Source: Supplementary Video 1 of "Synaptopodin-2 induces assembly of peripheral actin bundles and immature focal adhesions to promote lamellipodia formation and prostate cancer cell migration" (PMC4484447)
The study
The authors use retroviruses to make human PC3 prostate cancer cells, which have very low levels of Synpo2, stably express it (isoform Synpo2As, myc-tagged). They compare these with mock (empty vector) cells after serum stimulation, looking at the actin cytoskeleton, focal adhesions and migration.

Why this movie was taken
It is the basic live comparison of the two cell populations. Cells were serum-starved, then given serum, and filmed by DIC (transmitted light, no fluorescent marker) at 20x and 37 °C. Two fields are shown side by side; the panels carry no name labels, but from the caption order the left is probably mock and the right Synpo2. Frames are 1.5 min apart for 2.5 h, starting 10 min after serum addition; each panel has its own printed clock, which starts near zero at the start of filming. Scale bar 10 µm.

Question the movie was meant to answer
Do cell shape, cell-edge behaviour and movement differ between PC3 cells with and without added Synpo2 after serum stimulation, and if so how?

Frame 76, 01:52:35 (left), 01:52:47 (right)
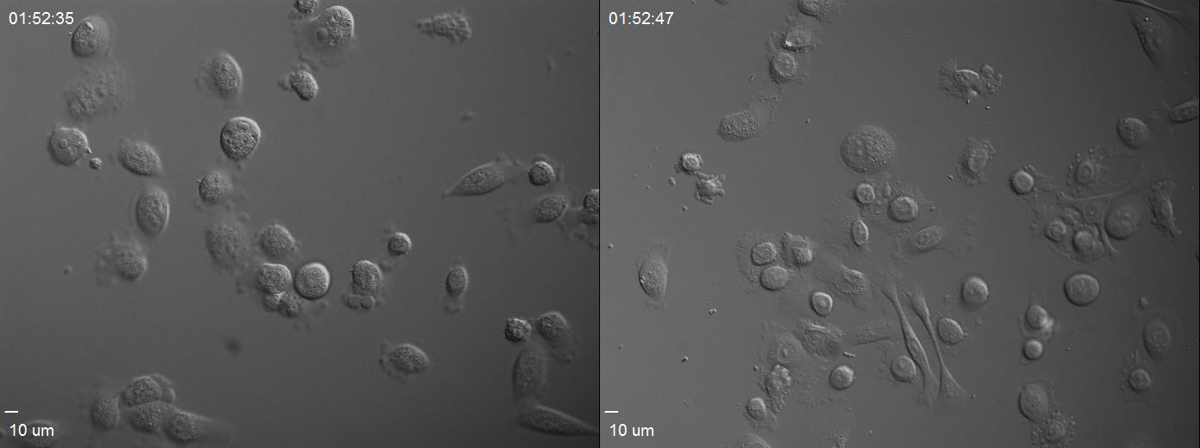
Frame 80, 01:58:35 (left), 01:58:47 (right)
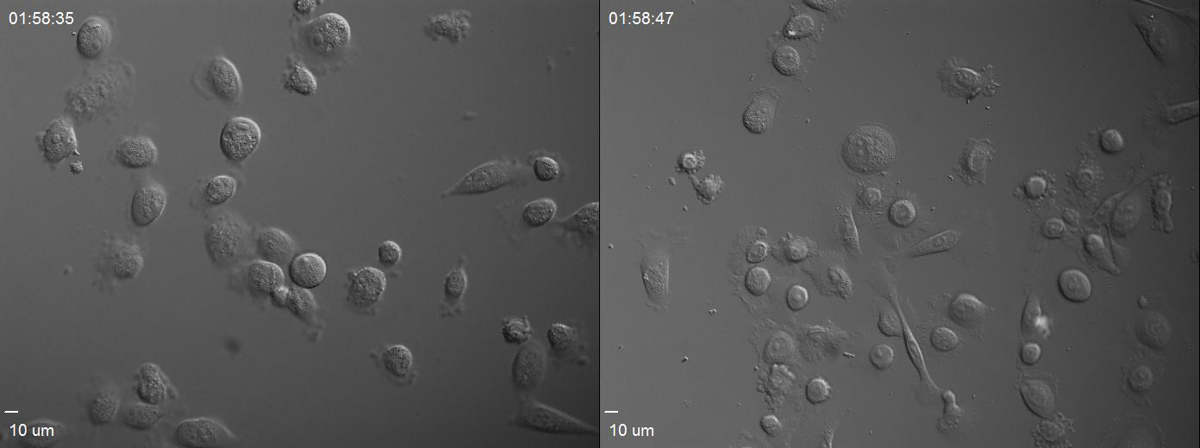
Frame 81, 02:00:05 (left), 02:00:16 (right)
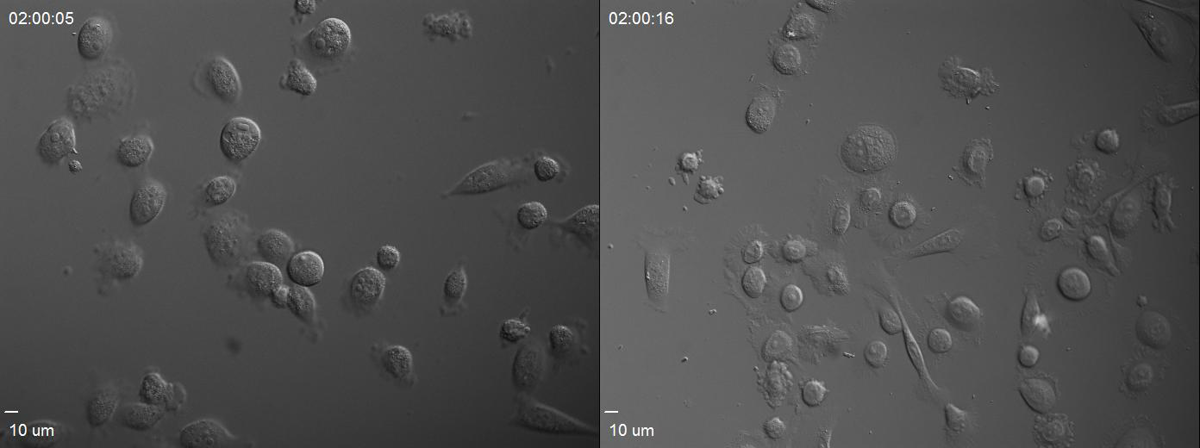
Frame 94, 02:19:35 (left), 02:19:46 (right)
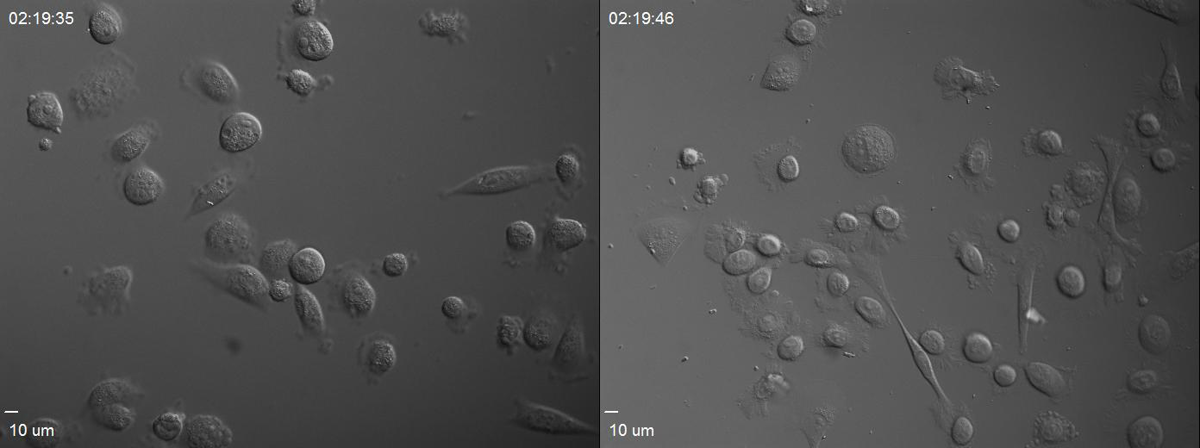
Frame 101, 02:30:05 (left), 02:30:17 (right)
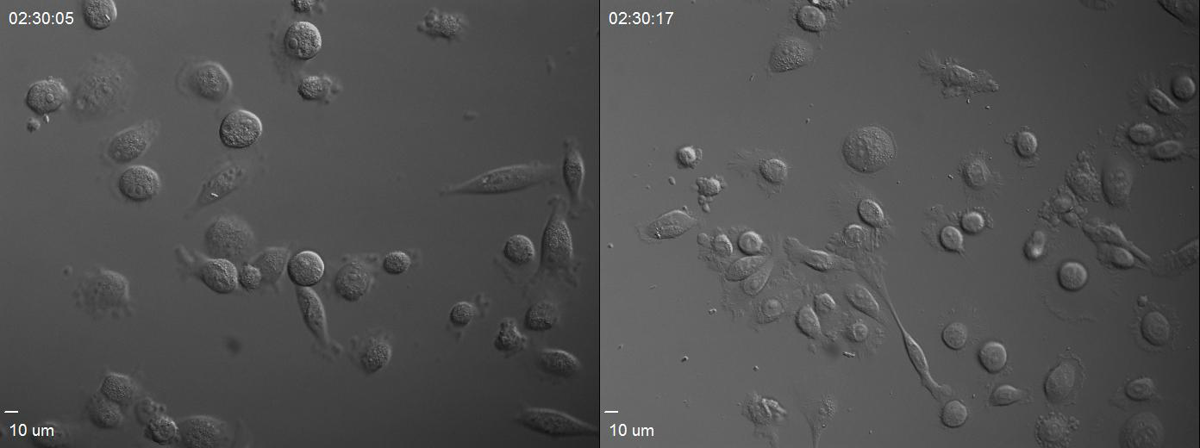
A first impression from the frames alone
Mock cells seem to drift from blebbing toward thin-edged, elongated shapes late on, so the difference may partly be one of timing. Seen: early close-ups show mainly round, bleb-fringed mock cells. From about frame 75, more of them have a smooth thin skirt, a fan or a pointed spindle form, and some formerly ragged cells have cleaner rims. Inference: mock cells may enter the same spread, polarised state later, making Synpo2 an accelerator or threshold-lowering factor rather than a switch between two modes. The notes compare the two populations but do not score the trend within mock.

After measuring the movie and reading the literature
Control cells bleb somewhat less later on
In one control field, bubbling edges were scored in 104 of 176 cell views early and 43 of 122 late, but of 15 cells followed through both periods only 5 bubbled less, so this does not show that control cells are simply slower to reach the Synpo2 state.

The first reader suggested that mock PC3 cells drift from blebbing to thin-edged, elongated shapes late in the film, so that Synpo2 might only speed up a change that happens anyway.

The tests that this needs most, a second mock field and film from before serum to later times, cannot be run here, and the paired test came out against it. Of 15 mock cells tracked through both periods, 5 were less blebbed later, 2 more and 8 unchanged (p=0.13).

The field as a whole does shift. I cut single-cell crops from twelve frames, shuffled them with time hidden and scored them; I had already seen the movie in order, so blinding was incomplete. Blebbed views fell from 104 of 176 to 43 of 122 after frame 65, and elongated views rose from 7 to 19. Resampling by approximate cell clusters kept both changes away from zero, but not the rise in smooth views. The first six-frame set alone showed no significant trend, and the elongated class rests on seven late clusters.

The changes also reverse in two cells followed by eye. The cell beside the smooth sphere went from spindle to round, spindle, blebby and spindle again, finally with blebs at its tip; the rod-carrying cell also switches.

Focus and light may contribute. Debris contrast fell mostly in the first third. Left brightness stepped down at frame 81, with blebbing 0.45 just before and 0.29 after.

Is it delayed entry into the Synpo2 state? At frame 90 mock blebbing, 4 of 25, was within the Synpo2 range of 8-21%, which favours the idea; at frames 97 and 101 it was back to 8 and 10 of 25. Mock coverage rose only from 30 to 34%. Synpo2 cells were mostly smooth at the first frame, so their onset was not filmed. The movie cannot distinguish accelerator from switch.

The paper reports mock blebbing, interconversion in Synpo2 cells, and a possible balance between migration modes. Its Fig. 5 shows mock examples spread at 0 min, rounder at 30 and oval or elongated at 60, and its supplement plots fewer small mock adhesions with serum. My untested inference is partial relaxation from serum-evoked contraction on top of reversible switching, about 50%. Fig. 3 was not opened. Bleb-to-lamellipodium changes are known in other cells; the nearest outside paper opened is PMC4773234. What is left is a modest shift in one field, not repeatable in the other movies.

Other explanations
(a) Delayed entry into the Synpo2 state (first reader's idea). For: some mock cells gain smooth skirts or fans, and at frame 90 mock B is 4/25 (16%), inside the Synpo2 range of 8-21%. Against: it returns to 8/25 and 10/25 at frames 97 and 101; pooled late B is 43/122 (35%); cells reverse; the S gain is not established; coverage rises little. Synpo2 cells are already mostly smooth in frame 1, so their onset is not filmed. About 18%.
(b) Stationary switching plus cell turnover, no real time trend. For: paired p=0.13, first set alone not significant, reversals, cells entering and leaving. Against: the cluster bootstrap interval excludes zero, though clusters are approximate. About 20%.
(c) Focus, illumination or scoring bias as the main cause. For: early loss of debris contrast, brightness step at frame 81 with lower B after it, scores that flip between neighbouring frames, and a scorer who had seen the ordered movie. Against: the main contrast loss precedes the late fall, B was already 0.45 before the step, spindle formation is plainly visible. About 12%; a partial contribution is likely.

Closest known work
Nearest: PMC4484447 (source, passages opened): same cells and movie, reports mock blebbing and bleb-to-sheet interconversion in Synpo2 cells; what is left is only the modest late shift and the reversals in mock, in one field. PMC4773234 (passages opened): mesenchymal precursors show only blebs on initial seeding, and later lamellipodia with blebs and blebs at the leading edge of elongated cells; different cells, seeding rather than serum. PMC3179504 (passages opened): substance P causes Rho/ROCK-dependent blebbing, gone within minutes in U373MG but lasting hours in HEK293-NK1R; different stimulus and cells. PMC4072770 (passages opened): Arp2/3 inhibition raises bleb-like protrusions in MCF10A; a perturbation. PMC3443221 (passages opened): DIP and mDia2 control blebbed/elongated interconversion in tumour cells; a perturbation. PMC4171704 and PMC4749172 (search abstracts only): switch model; blebbing versus lamellipodial Walker cells. Seven searches found no PC3 serum time course of blebbing.

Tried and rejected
Automatic aspect ratio from a segmentation mask: neighbouring cells merged and debris was included; taken at face value it gave no late rise in elongated objects (fraction above 1.7 was 0.20 at frames 71-80 and 0-0.02 after), against the scored E trend, but it is unreliable. Automatic debris detection for focus listed no usable objects; hand-picked debris was used, and two of the four spots are unreliable. Covered area is not comparable between panels because blurred left rims enlarge the mask. Fisher p values set aside for the cluster bootstrap. The remaining 74 right-field tiles were not scored.

